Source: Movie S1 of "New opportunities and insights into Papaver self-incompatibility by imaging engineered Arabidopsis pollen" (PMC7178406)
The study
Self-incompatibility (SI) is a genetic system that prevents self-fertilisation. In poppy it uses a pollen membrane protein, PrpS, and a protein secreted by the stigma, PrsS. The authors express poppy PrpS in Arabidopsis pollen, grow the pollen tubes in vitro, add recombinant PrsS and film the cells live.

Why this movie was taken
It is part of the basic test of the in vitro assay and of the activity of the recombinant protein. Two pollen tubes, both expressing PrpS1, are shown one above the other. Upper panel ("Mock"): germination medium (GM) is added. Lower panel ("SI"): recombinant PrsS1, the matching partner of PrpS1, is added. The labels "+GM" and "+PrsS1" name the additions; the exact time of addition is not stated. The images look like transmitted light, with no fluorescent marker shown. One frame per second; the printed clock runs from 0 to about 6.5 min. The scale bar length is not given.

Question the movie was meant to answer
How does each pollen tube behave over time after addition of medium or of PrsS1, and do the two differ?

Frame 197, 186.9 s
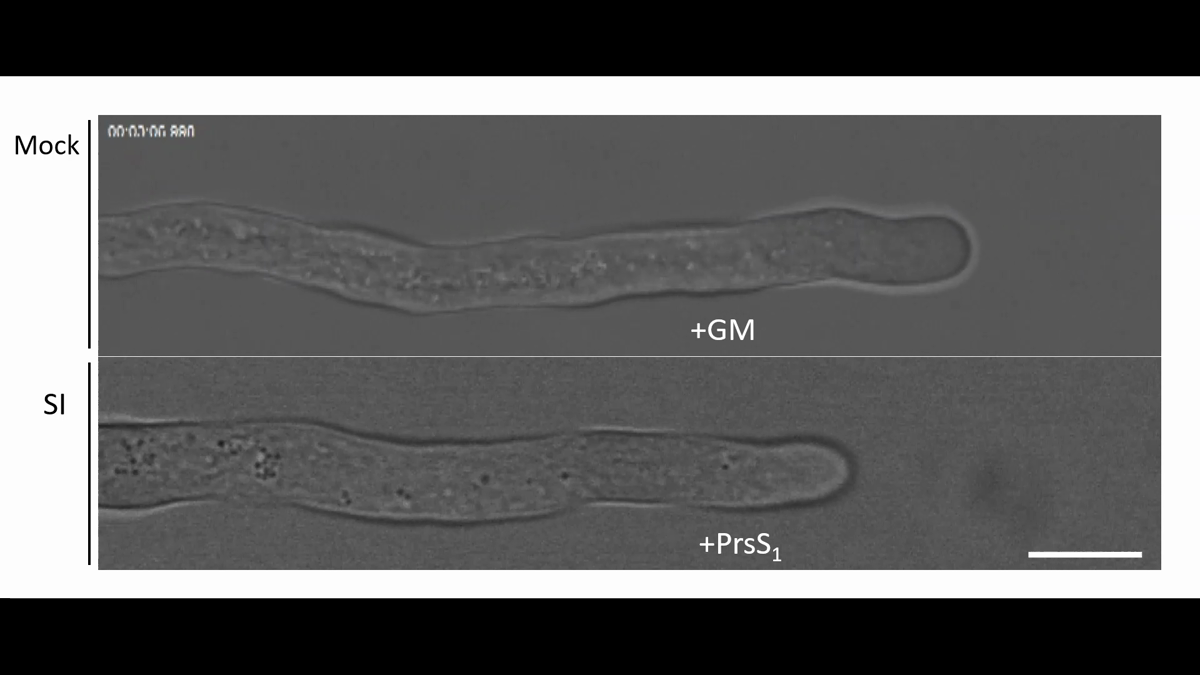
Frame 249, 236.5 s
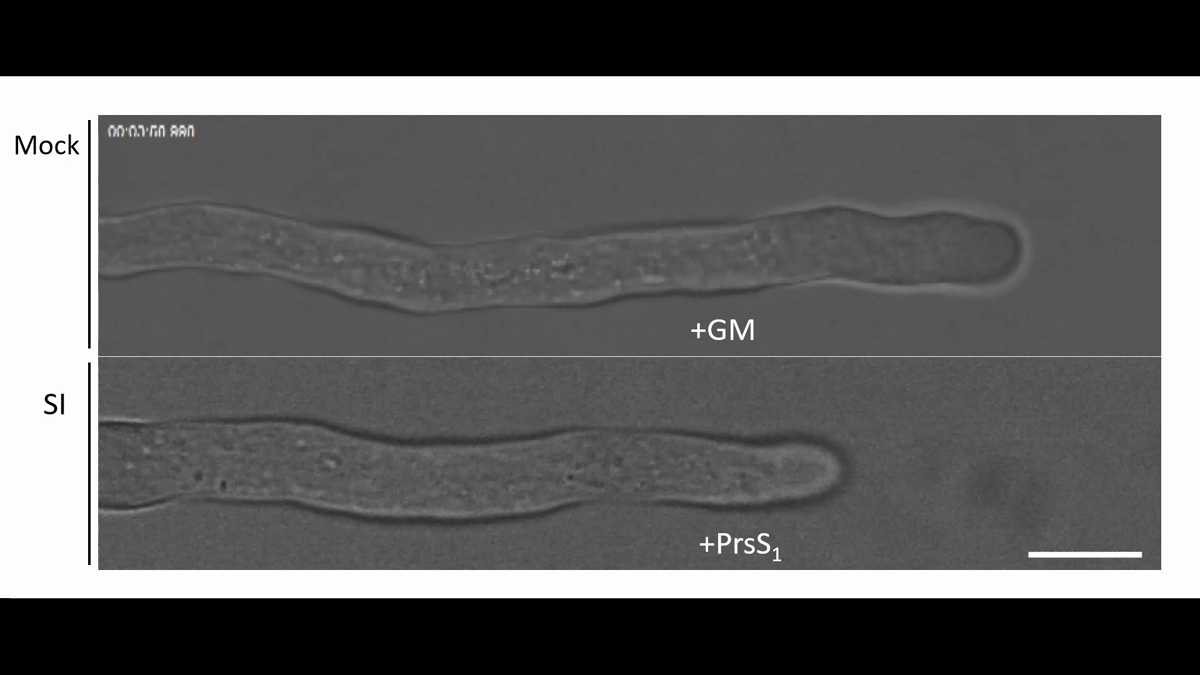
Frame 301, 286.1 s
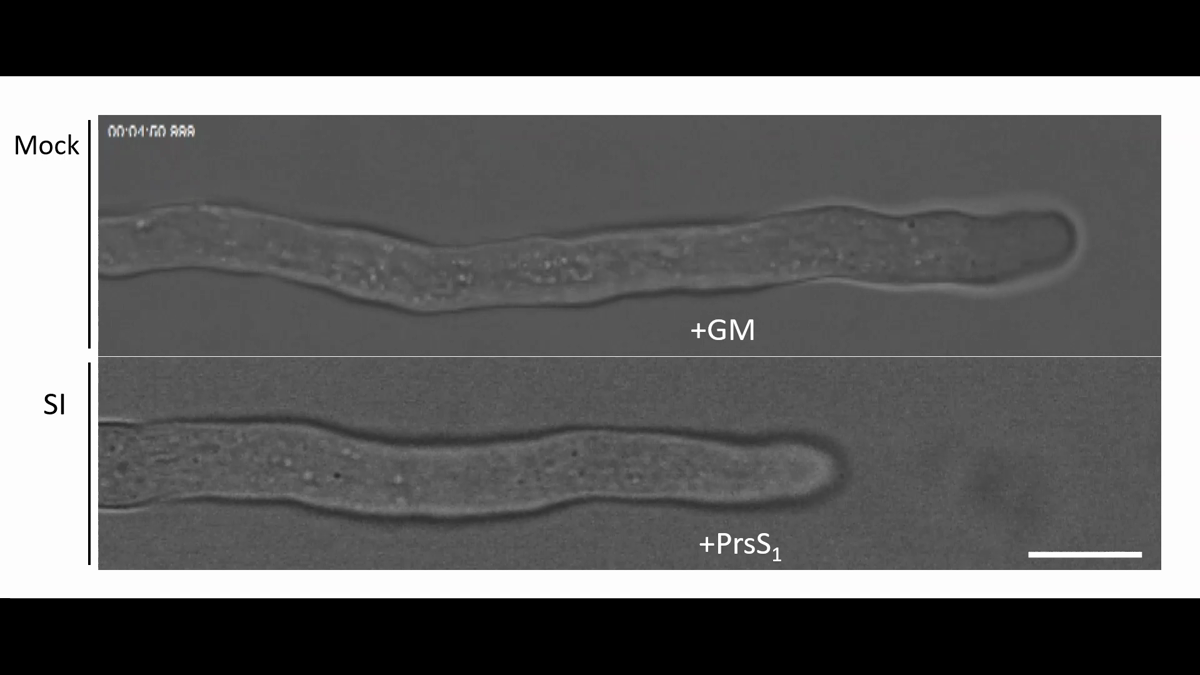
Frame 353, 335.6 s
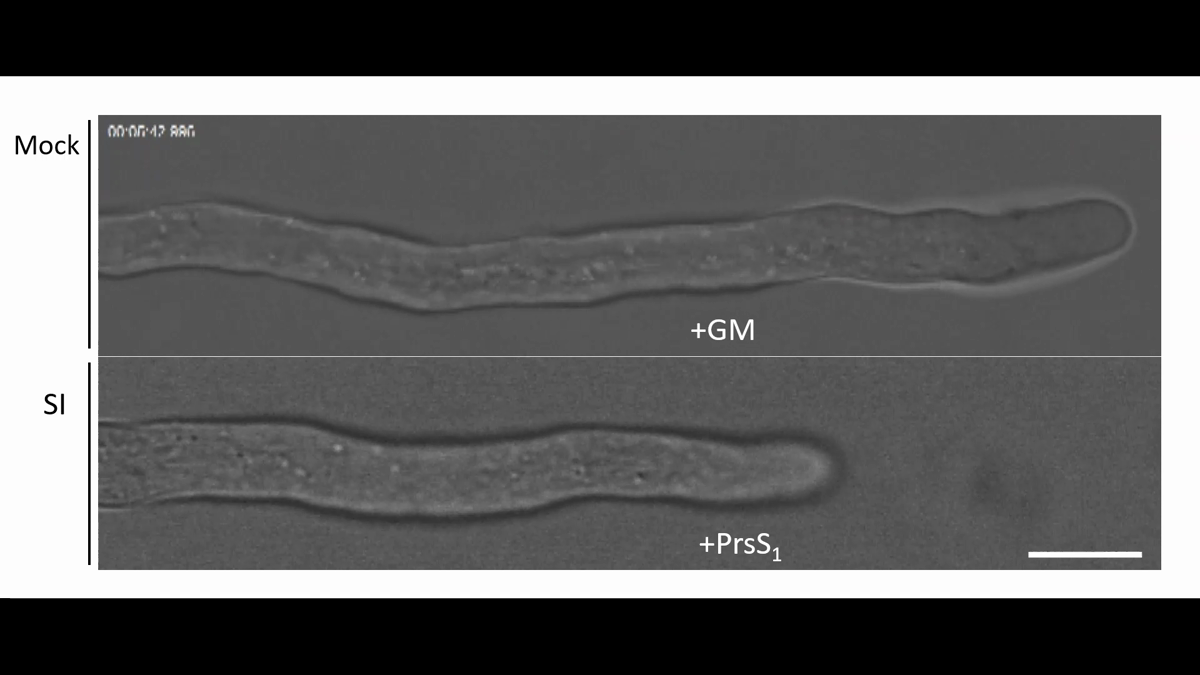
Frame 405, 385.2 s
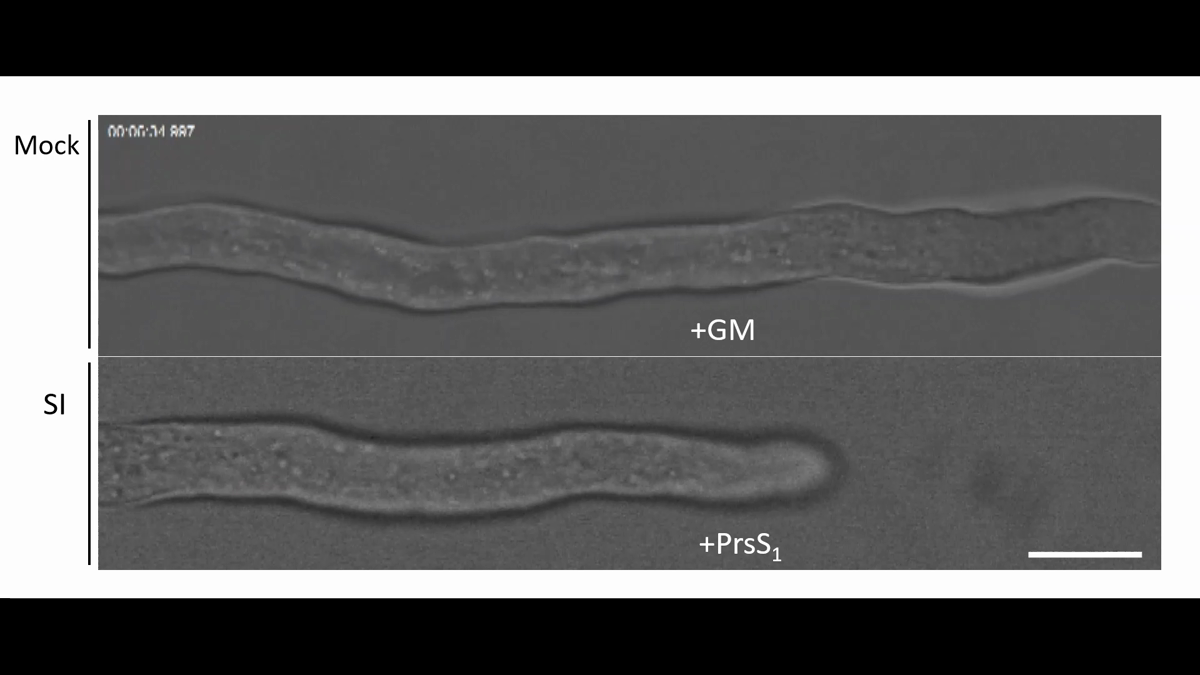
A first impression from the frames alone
Organelle immobilisation may sweep from the tip toward the grain instead of striking the whole shank at once. Seen: after growth arrest, what looks like one dark granule drifts steadily toward the grain between about 177 and 212 s. From about 267 s, a dark granule in the forward shank holds almost the same place through about 345 s. A second one nearer the tip holds its place from about 286 to 379 s. The earlier notes record rear-shank granules still creeping toward the grain until about 5:10 on the movie clock, so the forward granules park roughly 20 to 40 s before the rear ones. Inference: loss of transport could spread backward from the apex, as expected if the signal (calcium, protons, actin foci) starts near the tip, or if forward cables fail first. A whole-cell ATP drop would more simply slow all regions together. The evidence is a handful of granules in one tube, and identity between frames is not certain. The closing summary treats the shank as stopping together, so this front is not yet described.

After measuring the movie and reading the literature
Granules near the tip fall still slightly sooner
In one pollen tube given the incompatible protein, granules along the whole shank wind down over about a minute, and those nearer the tip look still some 10-25 seconds sooner; most of that lag fits forward contents already moving more slowly, so a stop wave running back from the tip is not shown.

What is missing comes first: there is one treated tube, no organelle marker, and no second movie in which organelle stopping can be measured. The cause of the stop is untested.

In this tube the tip stands still by about frame 125. Organelles go on moving, mainly grainward, and the shank then falls still between about frames 270 and 340; the one Mock tube keeps moving. The question was whether stillness sweeps back from the tip.

The impression has a basis. Of seven granules tracked, the two forward ones park by about 275 and 308-318, and four of five rear ones creep later, to about 337-350. Texture as a whole gives stop times earlier toward the tip by 3-5 frames per 100 px, some 20-25 frames over the shank. Yet the two forward granules stop in the wrong order for a front.

An earlier stop in front is not yet a front. Contents that were slower beforehand look still sooner when everything slows by the same factor. Rear texture decorrelated 1.39 times faster than forward texture during growth, 1.5 times after tip arrest and 1.4-1.6 times during the stop, while the rate fell about tenfold. At lags 1 and 3 the gradient did not measurably steepen at the stop, and an injected tip-first delay would have moved it. A delay fit with free baselines gives 0.03 frames/px, interval -0.01 to 0.065.

Some measurements lean the other way. At lag 5 the gradient steepens from the arrest phase to the stop, with an interval just excluding zero in one of two band widths. Compared with growth, all six variants steepen, though each interval includes zero. Near the tube centre the growth-phase gradient is weak, so part of it may arise around tip arrest. The Mock tube has no stable gradient, so I cannot call it normal anatomy. Focus drift and tip retraction add uncertainty.

The source paper uses this movie for growth arrest only. It does show calcium rising first in the tip region and F-actin foci first near the tip, and a sudden cortical actin freeze. In Movie S2 actin freezes mostly at 358-390 s, without a significant positional slope. A later paper reports an early ATP fall, and acidification in both tip and shank, which would suit a shared slowdown.

Verdict: forward contents look still somewhat earlier; a backward-running stop signal is possible but not supported.

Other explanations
1. True tip-to-rear stop front, or forward slowing that starts around tip arrest. For: positive delay slope at lags 2-15 and rear creep in 4 of 5 rear granules; lag-5 steepening and 6 of 6 negative stop-minus-growth changes; tip-first calcium and F-actin foci in the source paper. Against: no steepening at lags 1 and 3, front fit includes zero, granule pair in reverse order. At most about 0.065 frames/px. Likelihood about 22%.

2. Rear creep is passive retraction or settling, not late motor transport. For: tip recedes 18 px; contents drift grainward at most positions from about frame 140 to 310. Against: debris static and forward granules parked while rear ones creep. About 10% as main cause.

3. Focus and clear-zone artefact. For: defocus at frames 166-300; windows beyond x=740 show spuriously early stops. The gradient is weaker when the walls are excluded. Against: slope persists without x>640 at lags 3-15. About 8%.

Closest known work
Nearest: PMC7178406 (source, opened). Same: SI tube, minutes timescale, tip-first calcium and F-actin foci, sudden cortical actin freeze. Left as new: only the measured spatial order of organelle stopping, in one tube, with a cause not shown.
PMC9796540 (opened, passages): same Arabidopsis SI system; ATP at 66% in 2 min and 24% by 10 min; acidification very early in both tip and shank. Differs: my term search returned no organelle-motion result.
PMC13098185 (opened, passages): after SI mitochondria enter the tip clear zone; oxidation rises relatively uniformly. Differs: no stop timing in the passages read.
PMC10346980 (abstract only): lipid droplets in Arabidopsis pollen tubes reduced to wobbling by actin or myosin drugs. Differs: no SI.
PMC3695568 (opened, term search): no organelle motility passage.
PMC149062 (Geitmann 2000) was not available, and Geitmann 2004 is known only by citation; either may describe streaming arrest.

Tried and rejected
Straightened kymographs; autocorrelation maps with background and Mock controls; sigmoid stop times at six lags; signed correlation velocimetry; debris, wall and tip drift; gradient change with window bootstrap, narrower band, Mock and injected fronts. Fixed-threshold stop times of 0.35 and above returned no value because of end-of-movie padding, and are not used. In checks the sign of an injected shift was checked by its effect: a tip-first shift makes the ln-rate slope more negative. First S2 sigmoid fit failed in several windows and was replaced by change points. That first fit, at lag 2, had later times in rear windows (373-404 s) than in forward ones (287-351 s), one outlier excepted; the change points did not bear this out as a significant slope. Lag-1 stop times are noisy.

